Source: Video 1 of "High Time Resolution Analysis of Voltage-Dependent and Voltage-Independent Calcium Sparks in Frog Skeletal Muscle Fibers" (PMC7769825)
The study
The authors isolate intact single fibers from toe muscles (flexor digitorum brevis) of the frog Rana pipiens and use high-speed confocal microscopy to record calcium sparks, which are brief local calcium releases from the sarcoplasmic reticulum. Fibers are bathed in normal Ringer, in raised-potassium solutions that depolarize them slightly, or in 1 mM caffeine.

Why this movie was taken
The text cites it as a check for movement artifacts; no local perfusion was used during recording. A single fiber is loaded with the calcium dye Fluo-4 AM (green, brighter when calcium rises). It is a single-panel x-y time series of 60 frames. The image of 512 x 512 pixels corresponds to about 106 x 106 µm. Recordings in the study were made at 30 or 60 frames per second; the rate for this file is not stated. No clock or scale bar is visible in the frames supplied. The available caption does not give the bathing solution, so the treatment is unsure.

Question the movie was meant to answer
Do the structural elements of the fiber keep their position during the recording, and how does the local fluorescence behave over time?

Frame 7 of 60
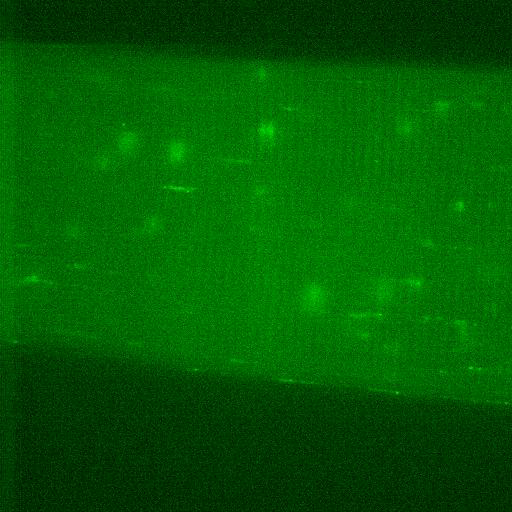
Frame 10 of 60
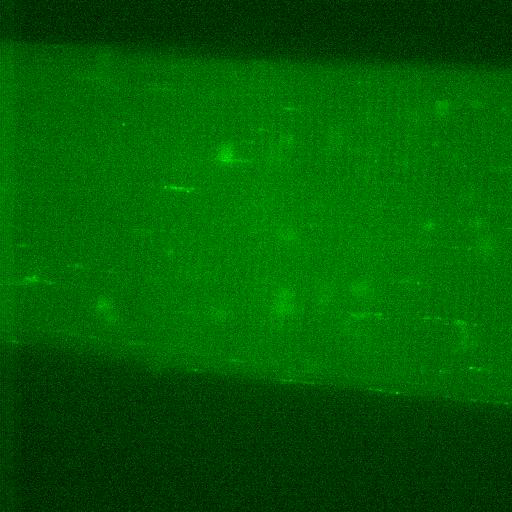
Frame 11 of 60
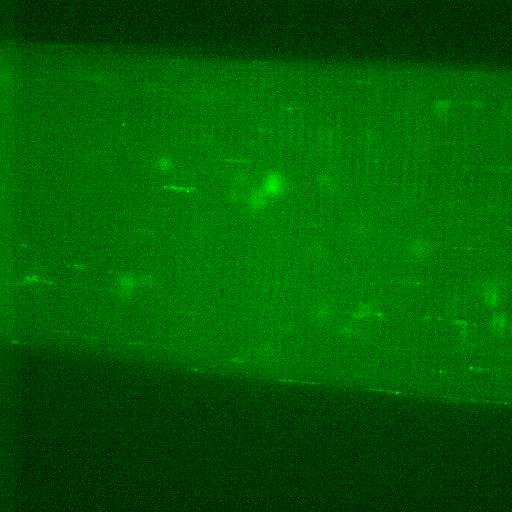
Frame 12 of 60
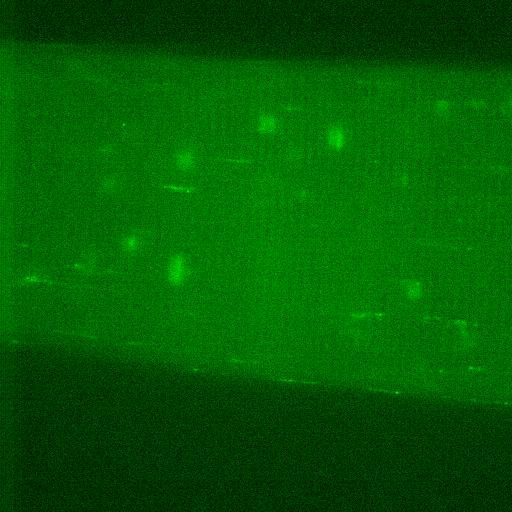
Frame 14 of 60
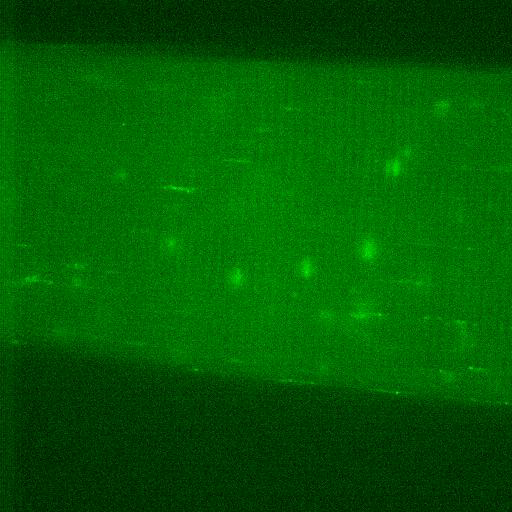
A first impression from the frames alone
Reused release site inside a short row of active sarcomeres, with sparks about one sarcomere apart along the axis. Seen: bright sparks return to almost the same point in frames 4, 36, 54 and 60. Weaker patches lie within about 1 µm of it in frames 31, 39 and 46, which the notes do not list. By eye, other sparks on the same level sit roughly one sarcomere to one side (frames 22, 58) and one or two sarcomeres to the other (7, then 9 and 24). Known: frog release channels sit at the Z-line triads, so centres should fall on a sarcomere lattice. Inference: this may be a strip of a few neighbouring triads with larger or more sensitive channel clusters, or a local store or membrane difference. The strip was chosen after seeing the data, so chance clustering is possible.

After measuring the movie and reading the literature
Some calcium spark sites fire repeatedly
In one caffeine-treated frog muscle fiber filmed for two seconds, calcium sparks returned to the same small places more often than a smooth chance model predicts, with one spot firing in six of 60 frames, although the authors reported no hot spots.

A calcium spark is a brief release from a small group of channels at a triad, and frog triads sit at the Z-lines. Does one spot in this fiber, with a short row of sarcomeres around it, fire preferentially? What cannot be answered comes first: there is one fiber, two seconds, one optical section, no staining and no usable second movie, so the cause is untested.

The spot is real. Six sparks in 60 frames (4, 31, 36, 46, 54, 60) fall on one Z-line. Their transverse scatter, 0.67 um, exceeds measurement error, so this is a Z-line stretch of about 1.6 um, perhaps several triads, rather than one point. Frame 39 is only a faint diffuse rise. The fiber does not drift.

The active row is not supported. Sparks across the fiber sit on a lattice of about 2 um, so one-sarcomere offsets are expected anywhere. Without the spot, the strip holds 9 sparks against 8.4 expected.

A wider pattern is better supported. Among 487 brighter sparks there are 71 same-place pairs against 40 expected from a null that keeps local density and lattice phase, and the excess survives removal of the spot and of bright structures. Equally active discrete triads leave too few often-used neighbourhoods (23 sparks observed, 1.9-5.5 expected). Several results weaken this. The excess is not significant for the brightest sparks (17 against 11, p=0.057). The null also under-predicts pairs three sarcomeres apart. Triads 2 um apart across the fiber would alone explain the nearest pairs. The split-half comparison is only suggestive (46 hits at zero shift, 41 at four sarcomeres). The named spot reaches p=0.01-0.04 after scanning the fiber.

Supplementary Figure 1 identifies the recording as caffeine at 30 frames per second. The caffeine map in Figure 5A matches my sparks best at zero shift, so it is very probably this movie, and it shows a bright cell at the spot. The authors conclude there are no hot spots, using 3.3 um squares and same-frame distances. On that grid I also find little departure from Poisson (variance/mean 1.06-1.28). The two results therefore differ in scale rather than contradict each other. Several source figures, including 1, 2, 4, 8 and 9, were not opened.

Repeated release at fixed places is known: PMC8373864 reviews it for frog and mouse muscle, and PMC10205181 shows it in heart. What may be new is the fine-scale excess in this one caffeine-treated fiber. A longer recording with depth control and receptor staining would decide it.

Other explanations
(1) Equal-rate but discrete triads, about 20%. For: 10 px spacing alone explains the nearest pairs (p=0.195) and 8 px the 6-10 px pairs (p=0.958). Against: no tested spacing (5, 8, 10 px) gives enough sparks in often-used neighbourhoods; other spacings not tried.
(2) Focus, loading or optical sampling on a fine scale, about 15%. For: one optical section, no control. Against: smooth-density null and comparison with neighbouring sarcomeres remove broad gradients only.
(3) Artefact (static bright structures, compression grid, drift, one spark over several frames), about 5%. Against: no drift; centres show no clear modulo 8 or 16 px bias; masking keeps the effect; pair counts need 3 or more frames apart; lag-1 repeats not raised.
(4) Chance: possible for the named site, which was chosen after viewing (p=0.01-0.04 scan-corrected); a mis-calibrated null could also inflate the whole-fiber excess.
(5) Active row: not supported; without the site, 9 sparks against 8.4 expected. Sparks all over the fiber sit on the lattice, so one-sarcomere offsets are expected anywhere.

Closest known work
Nearest opened: PMC8373864 (passages read; honey bee muscle). Same: hot spots with repetitive release; it reviews the 'rep-mode' in frog cut fibers (Klein, Lacampagne and Schneider 1999, J Physiol; not found by search, not opened) and recurring sites in mouse fibers, and says caffeine increases repetitive events in intact frog fibers, citing the source paper. Differs: other species; no x-y repeat statistics for caffeine-treated frog fibers in the passages read.
PMC10205181 (passages read; rat heart): recurring spark sites a few hundred nm wide. Same kind; other tissue and receptor.
PMC13297114 (parts read): same group, stepwise gating within frog sparks; my search terms found nothing on site reuse.
PMC7769825 (source, text read): Z-line locking, and a claim of no hot spots.
Left as new: only the measured fine-scale reuse in 1 intact caffeine-treated fiber.

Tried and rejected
Active row: tested, not supported. Simple shift null without Z-line tilt: exaggerates the excess, replaced by the phase-preserving null. Whole-image lattice fit: inconsistent sarcomere lengths; phase tracking is weak where striations are faint. Lower-edge detections: removed as edge noise. Post-release silence: lag-1 repeats 2 against 4.7 +/- 2.2, not significant. Unplanned excesses at 6-10 px transverse (81 against 52; 29 against 14 for the brightest) and at three sarcomeres (151 against 122) are unexplained; the first is larger than the 3-6 px excess, which a simple single-site picture does not predict. Detection check: minima below the same threshold numbered 56 against 1045 maxima.

